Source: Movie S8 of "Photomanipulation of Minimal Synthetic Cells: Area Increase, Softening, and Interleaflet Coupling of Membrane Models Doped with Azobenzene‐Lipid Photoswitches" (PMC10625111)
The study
The authors use giant unilamellar vesicles (GUVs), cell-sized synthetic lipid bilayers with no living cells, to test how the photoswitchable lipid azo-PC affects membranes. UV light (365 nm) drives azo-PC from the trans to the cis form; blue light drives it back.

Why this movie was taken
In most experiments azo-PC is mixed in when vesicles are made. Here preformed pure POPC vesicles were instead incubated for 20 min with azo-PC added from outside (15.56 µM, about 1:1 with POPC; added in dichloromethane/methanol). Single-panel phase contrast, no fluorescent marker; vesicles were prepared in sucrose and diluted in glucose. Printed labels mark UV and blue illumination. No electric field is described for this experiment. Acquired at 100 frames per second; the printed clock runs from 0.00 to about 48.90 s. Many frames in the file are repeats. No scale bar is visible in the frames seen.

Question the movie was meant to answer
Do vesicles given azo-PC from outside respond to UV and blue light, and if so how does their shape behave under each?

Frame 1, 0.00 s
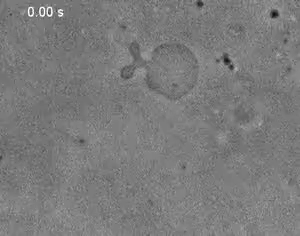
The system is a synthetic, cell-sized vesicle: a single closed POPC bilayer around trapped sucrose in a glucose bath, visible because the two sugars differ in refractive index. Its shape depends on membrane area, the volume enclosed and any mismatch between the two leaflets. Sugars hardly cross the bilayer and osmolarity pins the volume, so over seconds any added area must appear as undulations, buds or tubes. Azo-PC supplied from outside should enter the outer leaflet first, and phospholipid flip-flop is typically slow. In other work, UV-driven trans-to-cis switching bends the azobenzene tail, enlarging the area per lipid and softening the bilayer; blue light reverses this. The experiment tests whether enough azo-PC has inserted to make this vesicle respond.

No illumination label is printed yet, so azo-PC is presumably mostly trans. The vesicle is a nearly round, slightly uneven body carrying an outward, two-lobed protrusion that meets it at a narrow neck, so the membrane already has more area than a sphere needs. Outward budding fits outer-leaflet insertion, but a protrusion left from vesicle formation, or a small adhering vesicle, would look similar. The dark grains nearby may be undissolved lipid, though nothing here identifies them.

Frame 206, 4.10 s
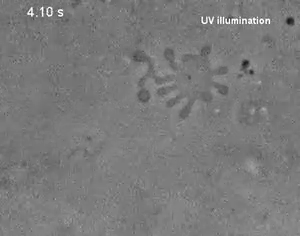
The vesicle answers UV within about a tenth of a second by turning its smooth wall into outward fingers, so externally supplied azo-PC has evidently inserted in quantity. Before UV, the body stayed nearly round while its flattened and bulging stretches kept shifting, the mark of a slack, thermally undulating bilayer. It still held that shape at 3.40 s with UV labelled on. At 3.50 s shallow lobes stand around most of the wall at once; by 3.60–3.70 s they are round-headed fingers, and by 4.10 s about ten ring a smaller central body. Lobes rising together suggest that the whole membrane buckled, rather than one weak spot giving way.

Trans-to-cis switching probably expanded the azo-PC-bearing membrane faster than the enclosed volume could change. Fingers rather than simple elongation suggest that the outer leaflet expanded more than the inner one, as expected if azo-PC sits mainly outside and flip-flop is slow. Outward direction alone does not prove this: a different photoswitch thought to occupy both leaflets also drives outward buds, with solution asymmetry a likely cause (PMC6096984). The fingers keep the dark contrast of sucrose, so they are probably filled from the lumen; the paler centre may have thinned or left focus.

The original protrusion also lengthened and its lobes spread apart, which makes an inert adhering vesicle less likely.

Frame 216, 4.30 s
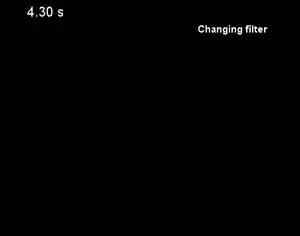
The vesicle keeps its fingered shape up to the last view under UV, then goes unobserved while the filter is changed. At 4.20 s the fingers still ring the central body in much the same places, with no clear new ones. Small differences in their outline and contrast are within the flicker of the image, so this short window cannot show whether the shape has settled or is still evolving.

The black frame says nothing about the membrane itself. In other work, cis azo-PC reverts to trans very slowly in the dark, over hours, so UV ending should not by itself reverse the area gain. The outer leaflet probably stays expanded and the fingers should largely persist, although lumen fluid and lipid can still redistribute along them. If the fingers are still there when imaging resumes and then retract under blue light, that would support photoswitching rather than heating or irreversible damage as the cause.

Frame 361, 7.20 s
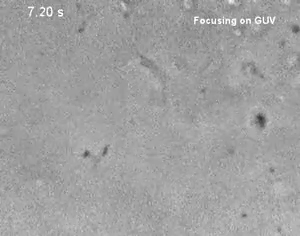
The vesicle is still there, but its shape can barely be read. It was unobserved for nearly three seconds during the filter change, and at 7.20 s the operator is still searching for focus. A very faint, broad shadow carries a dark speck like the one seen inside the fingered body, and a few short, finger-like shadows lie along its edge. The curved streak meets this shadow where the original protrusion stood, so it is probably that protrusion out of focus. The vesicle has therefore probably not burst; defocus prevents saying how many fingers remain or how long they are.

No blue label is printed yet, so azo-PC is probably still largely cis and the outer leaflet still expanded. In a vesicle of the same study made with azo-PC already mixed in, the area gained under UV largely survived a similar filter change and was lost only when blue came on. The field is brighter than under UV, however, which suggests that the blue filter is already in place, so the label is the only guide to when blue light reaches the membrane. The useful comparison is the shape when the vesicle is refocused: fingers present before blue acts would show that the UV-induced shape outlasts UV.

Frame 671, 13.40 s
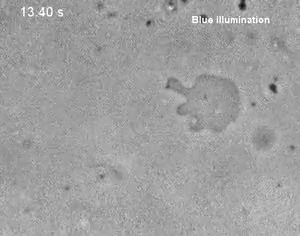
The vesicle has taken its fingers back without losing its contents, although blue light does not leave it smooth. During refocusing, by about 8.0 s, a faint rounded outline already replaces the ring of fingers, before blue is labelled. At 8.70 s, with the label on, it is a nearly round, sucrose-dark body about as wide as before UV, with a single necked protrusion and a low bulge beside it. So little sucrose can have leaked. Cis-to-trans switching is the likely cause, but the retraction was seen only out of focus and appears to precede the label; blue may have come on early, or the fingers may have relaxed by themselves.

The membrane then deforms again, over seconds and unevenly. The bulge becomes a distinct lobe around a pale spot by 9.90 s and lengthens, and by 13.40 s clefts separate several lobes along that side while the opposite side stays smoother.

If azo-PC sits mainly in the outer leaflet, its contraction would favour inward bending, so the pale spots may be glucose-filled pockets and the lobes partly what remains between indentations. Relaxing excess membrane, or uneven azo-PC, could also contribute. My earlier expectation of simple finger retraction under blue was therefore too simple.

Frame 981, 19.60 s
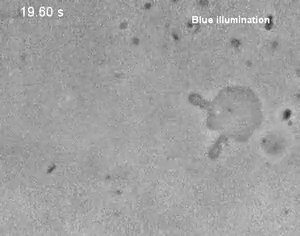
The vesicle is sorting its slack membrane under blue light: several shallow lobes give way to a rounder body with two distinct, necked protrusions. The middle lobe sinks to a shoulder by 15.50 s. Beside it, the lower lobe rounds into a bud, has a thin neck by about 16.20 s and then lengthens, while the original protrusion persists. The rest of the wall is scalloped and angular at 14.40–15.50 s but much smoother by 19.60 s.

Excess area has probably flowed from broad undulations into a few protrusions, which let the body round up without the trapped volume changing. Blue light has therefore not removed all the slack. Some was present before UV, and some may come from incomplete switching: in other work, small azo-PC vesicles in salt-free water kept about 30% cis under blue (PMC11636378).

Outward buds fit poorly with contraction confined to the outer leaflet, so azo-PC may have reached both leaflets, or older curvature may persist. My inward-pocket reading of the pale spots is weakened: one clear spot remains, shifting relative to a dark speck, and the clefts have opened rather than deepened into the body.

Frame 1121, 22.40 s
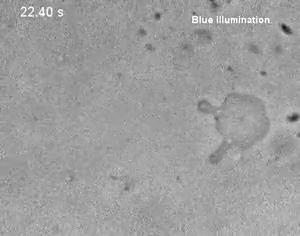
The vesicle has settled into a two-protrusion shape under continuous blue light, with its membrane still slack. Both protrusions persist and no new ones form. The upper one changes from a club on a broad stalk to a rounder head on a thinner neck by 22.40 s, while the lower one stays elongated and its neck looks, if anything, wider than at 19.60 s. The bulge of wall between them flattens.

The body's corners and flat stretches keep moving, angular at 20.50–21.00 s and different again by 21.90 s. A taut membrane would suppress such undulations, so the protrusions probably have not absorbed all the spare area. With most azo-PC presumably back in trans by now, this looks more like slow redistribution of lipid and lumen fluid than fresh switching, though a slight tilt could also alter the necks' apparent width.

The pale spot near the upper neck is no longer distinct by 22.40 s, giving still less support to a stable inward pocket.

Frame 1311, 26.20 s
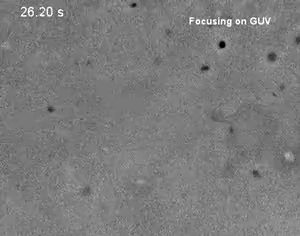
The vesicle has come through the end of blue illumination with its shape apparently intact. At 26.20 s, during refocusing, a faint rounded body still carries the upper protrusion on its neck, and the dark speck just below that neck keeps nearly the same place relative to it as at 22.40 s, so this is almost certainly the same vesicle, slightly displaced. A faint shadow also lies where the lower protrusion was, so that one has probably not retracted, although its outline is too blurred to measure.

Trans is the thermally stable form of azo-PC, so removing blue light should not switch it back. The surviving protrusions therefore probably reflect spare membrane area and curvature that need no continued illumination, although the membrane's undulations and neck width cannot be judged here.

As in the later part of the earlier refocusing, the vesicle is recognisable before any new light is labelled. If UV follows and fingers form again, the response would be repeatable rather than one-off damage.

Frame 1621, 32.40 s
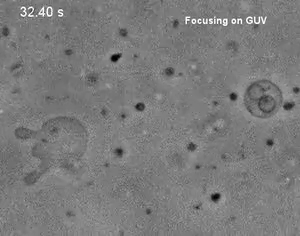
The vesicle keeps its two-protrusion shape after blue light ends, so this shape needs no continued illumination. The lower protrusion stays faintly traceable through the blur from 26.80 s and is sharper by 28.30 s. The stage is then moved, and the vesicle comes back into focus at 31.40 s with the same pair of protrusions. Grains beside it make the same jump across the field, so it is the same vesicle and not a look-alike.

By 32.40 s a shoulder bulges between the protrusions, and the lower one looks more like a round head on a narrower neck. Slack membrane is probably still redistributing without fresh switching, although flow from the stage movement or a change of focus could contribute.

The round vesicle enclosing smaller ones, in view from 29.80 s, is a neighbour, not the first one rounding up. Its smooth outline suggests little spare outer membrane, but its light exposure and azo-PC content are unknown.

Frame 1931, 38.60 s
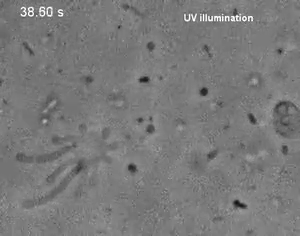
The vesicle repeats its UV response as fast as the first time, so the fingers come from a repeatable area gain rather than one-off damage. At 33.40 s, with UV labelled on, it still has its body and two protrusions. By 33.50 s the shoulder between them is a short finger, and by 33.70 s lobes stand around the rest of the wall. The two protrusions themselves extend without a break into the two longest fingers, so existing necks gave the easiest outgrowth while new fingers formed elsewhere. By about 37 s the round heads have evened out into tubes of nearly uniform width, which lengthened further, so lumen fluid and membrane were still redistributing after the fast phase. The tubes then persist to 38.60 s, slowly bending and straightening.

The neighbour responds too: by 33.50 s its round outer membrane is angular, then teardrop-shaped, and its larger inner vesicle elongates. It shows no outward fingers, so its azo-PC may be scarcer or more evenly split between leaflets. The inner vesicles may contain azo-PC, or be squeezed by the deforming outer membrane.

Heating by UV alone is unlikely: an azo-free POPC vesicle in the same study, held in an electric field, kept its shape through about 17 s of UV. It had not received the solvent, however.

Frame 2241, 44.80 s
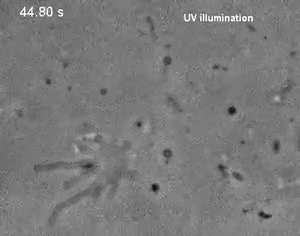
The vesicle holds its fingered shape through another six seconds of UV, which suggests that azo-PC has reached a light-maintained, mostly cis steady state and that the area gain is complete. The two longest fingers show no clear lengthening or retraction and stay smooth, without breaking into beads or pinching off. They do keep bending: the upper one loses its curve and is nearly straight by 44.80 s, while the lower one acquires a hooked end. Thermal motion of a softened membrane could cause this, as could drag from the flow carrying both vesicles the same way.

Shorter fingers sharpen beside the lower one around 40.70–42.70 s, then fade, so they probably swing through the focal plane rather than grow and shrink. A dark spot shifts from the base of the lower finger to that of the upper one; it may be a finger seen end-on or an attached grain, and either would fit rotation of the vesicle.

The neighbour drifts out of view, so its later response cannot be followed.

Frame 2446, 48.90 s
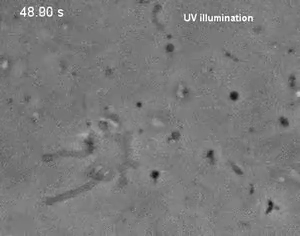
The vesicle ends the movie still fingered, about 15 s into its second UV exposure, so its expanded membrane remains stored in tubes that neither retract fully nor visibly detach. In a vesicle of the same study with azo-PC mixed in from the start, outward buds merged back into the body within about 10 s of continued UV. Tubes that last longer here fit a lasting mismatch between the leaflets, though the vesicles also differ in slack. The tubes still flex: the lower finger loses its hooked end and is nearly straight by 48.90 s, while the upper one appears shorter, with a rounder tip and a sharp bend at its base. Tilt out of focus could explain that shortening, and one round tip is not evidence of beading.

The dark spot stays at the upper finger's base and lengthens along the bend at 48.90 s, so it is probably a stretch of tube seen nearly end-on. By 46.80 s a faint, knobbly rim joins the short fingers on the far side of the pale centre, so a body persists between the tubes. By rough estimate the tubes could hold only about a tenth of the volume of a sphere as wide as the earlier body, so most of the lumen should still be there unless sucrose leaked.

Externally added azo-PC therefore supports two rounds of UV-driven outward tubulation. Reversal is less secure: the fingers were lost out of focus, apparently before the only blue label, and no second blue exposure follows.

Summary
The system is a sucrose-filled POPC vesicle whose membrane took up azo-PC from outside. Its trapped volume changes little over seconds, so when UV-driven switching to cis expands the membrane, the extra area must bend into new shapes. At 0.00 s the vesicle was already slack, a near-round body with one necked, two-lobed protrusion. Under UV it was smooth at 3.40 s, lobed at 3.50 s and fingered by 3.70 s, with about ten outward fingers by 4.10 s, probably because the outer leaflet expanded more than the inner. After the filter change it was badly out of focus; a rounded outline reappeared by about 8.0 s, and at 8.70 s, under blue, it was near-round and sucrose-dark again, about as wide as before. Several lobes then formed and resolved by 19.60 s into two necked protrusions, which outlasted blue light. From 33.50 s a second UV exposure extended these two protrusions into the longest fingers and raised others around the wall. They flexed, without clear beading or detachment, until 48.90 s, with a body still faintly outlined between them.

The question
Partly. The UV half is answered clearly for this vesicle: it turned its slack wall into outward fingers twice, each time within about 0.3 s of the UV label, and kept them through the second exposure to 48.90 s. A neighbouring vesicle also deformed by 33.50 s, but without outward fingers. The blue half is weaker. The vesicle was compact at 8.70 s and stayed so to 22.40 s, fluctuating with lobes and protrusions rather than becoming a smooth sphere, but its fingers were lost out of focus, apparently before blue was labelled, and blue was applied only once. In the same study's vesicle with premixed azo-PC, the area gain largely outlasted the filter change and was lost when blue came on, over several cycles, so photoswitching remains the best explanation. UV heating alone is unlikely, because an azo-free POPC vesicle in an electric field kept its shape under UV. No azo-free vesicle was given the solvent, so a solvent effect is not excluded.

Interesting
1. In the second UV response the two existing protrusions grew directly into the two longest fingers (33.40–33.70 s). Existing necks may seed tubes by sparing the cost of bending a new one. Sure of the continuity, unsure of the cause. Test: record many vesicles through repeated cycles without moving them and map finger sites.

2. The neighbour's larger inner vesicle elongated under UV as its outer membrane became angular and teardrop-shaped. Azo-PC may have reached internal membranes, or the outer membrane may have squeezed them. The deformation is fairly certain, its cause is not. Test: compare inner vesicles touching and not touching the outer membrane, with fluorescent azo-PC to locate it.

3. Under blue, lobes became outward necked buds (13.40–19.60 s) that persisted without it. Azo-PC in both leaflets, leftover curvature and slack, or incomplete switching could explain this; in salt-free water azo-PC vesicles kept about 30% cis under blue (PMC11636378). Low confidence in any. Test: vary incubation time and add salt, and measure area and leaflet distribution, with micropipette aspiration and quenching of a labelled azo-PC.

